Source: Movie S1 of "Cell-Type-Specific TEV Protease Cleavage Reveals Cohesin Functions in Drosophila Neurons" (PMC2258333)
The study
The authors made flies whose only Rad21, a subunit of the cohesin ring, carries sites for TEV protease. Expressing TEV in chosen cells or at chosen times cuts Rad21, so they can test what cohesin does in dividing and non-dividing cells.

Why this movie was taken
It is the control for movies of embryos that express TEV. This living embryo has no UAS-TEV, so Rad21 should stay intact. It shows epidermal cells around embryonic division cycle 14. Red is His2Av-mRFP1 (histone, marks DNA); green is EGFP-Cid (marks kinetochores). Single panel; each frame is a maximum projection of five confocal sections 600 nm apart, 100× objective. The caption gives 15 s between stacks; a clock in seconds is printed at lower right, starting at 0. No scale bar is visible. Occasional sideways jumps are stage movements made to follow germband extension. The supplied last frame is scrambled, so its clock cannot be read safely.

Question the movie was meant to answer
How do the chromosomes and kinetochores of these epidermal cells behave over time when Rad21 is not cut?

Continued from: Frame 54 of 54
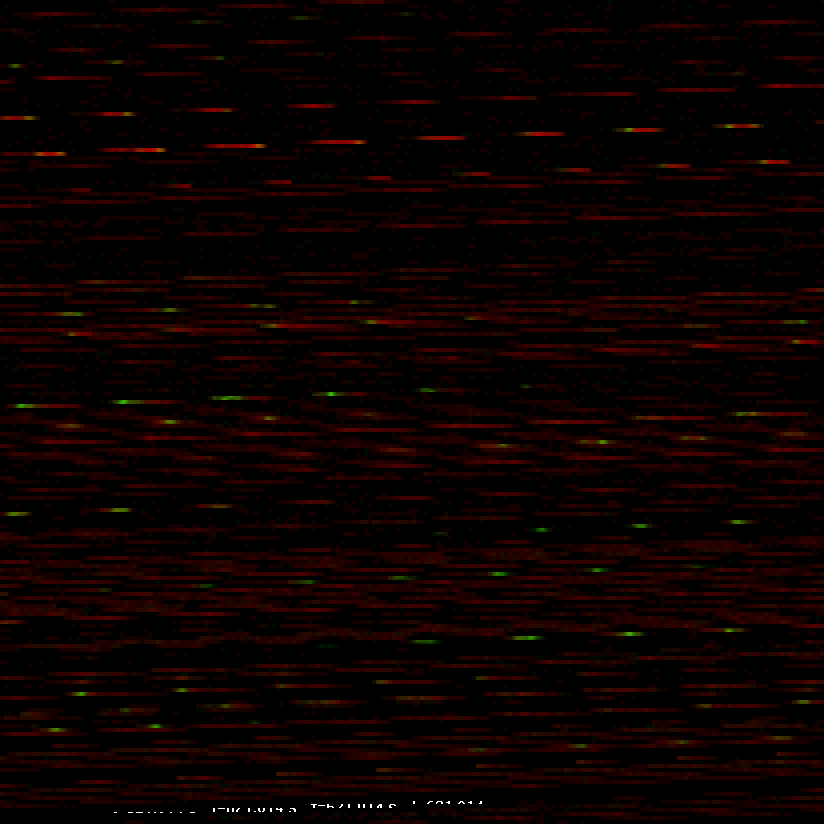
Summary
In this epidermis, Rad21-containing cohesin should hold sister chromatids together until separase cuts it, letting the spindle pull sister centromeres to opposite poles. Early on, most nuclei were in interphase or early prophase, with Cid clustered to one side in a Rabl arrangement. A cell at the right field edge was already in prometaphase, with Cid central between its arms, and was in anaphase by 113 s, one set in view. A cell at the opposite edge went through anaphase between about 127 and 169 s, and its daughters were rounding up by 282 s. The best-followed cell gathered its centromeres from about 127 s. Its Cid stayed central among splayed arms until 296 s, split by 310 s, and its chromatid sets were apart by 338 s. Three neighbours followed between about 451 and 508 s, and a chromatid set at the field edge, probably from a further neighbour, moved inward from 579 to 621 s. Daughters that stayed in view kept Cid at the poleward side while their chromatin rounded and swelled. Another cell, whose nuclear outline collapsed by 437 s, still held its sisters together at 621 s, the last readable view.

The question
With Rad21 presumably intact, centromeres stay grouped within one chromosome mass through prometaphase, for roughly 140 to 190 s, then separate within one or two stacks. Arms trail, and no bridge lasts. The movie answers this partly. Segregation is clear in frames 10–15, 22–25 and 33–37, and centromere-first polarity is plain in frame 36. Support for continued cohesion is indirect, because sister pairs are rarely resolved and tidy plates were not seen. Few cells are followed, many leave the thin slab, and frames 46–54 are scrambled copies of frames 37–45. Cohesin and separase are unlabelled, so attributing this behaviour to Rad21 requires comparison with TEV-expressing embryos. In the companion TEV movie (Movie S2), Cid soon lies at opposite edges of the chromosome mass, yet condensed chromatids then stay scattered for over 600 s without forming two compact sets. That contrast supports the reading here.

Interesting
Arms disengage later than centromeres: about 28 s in the best-followed cell, and one thin arm spanned a neighbour's gap at 480 s but was gone by 494 s. Length, residual catenation or late arm-cohesin loss could explain this; in budding yeast, sisters part gradually from centromere to telomere, partly because some cohesin escapes removal at anaphase onset (PMC2938479). The lag is fairly certain, its cause is not. Partial topoisomerase II inhibition, or labelled Rad21 with markers along arms, could separate these.

Three neighbours entered anaphase within about 45 s. A local mitotic cue is plausible, since patterned *string* (Cdc25) sets the cycle 14 mitotic domains (PMC9262390), but the small sample makes this only moderately sure. Wider imaging with a *string* reporter and spatial statistics would test it.

The best-followed cell's chromosome bar turned by about 90° between 212 and 268 s, then held that direction until anaphase began by 310 s, while the axis of two daughters nearby barely turned from 226 to 254 s. Its spindle was probably rotating toward a cortical cue, as Pins-dependent spindles do in some mitotic domains (PMC9262390), but tilt through the slab leaves this unproven. Deeper stacks with labelled tubulin and membranes, then loss of Pins or Mud, would test it.

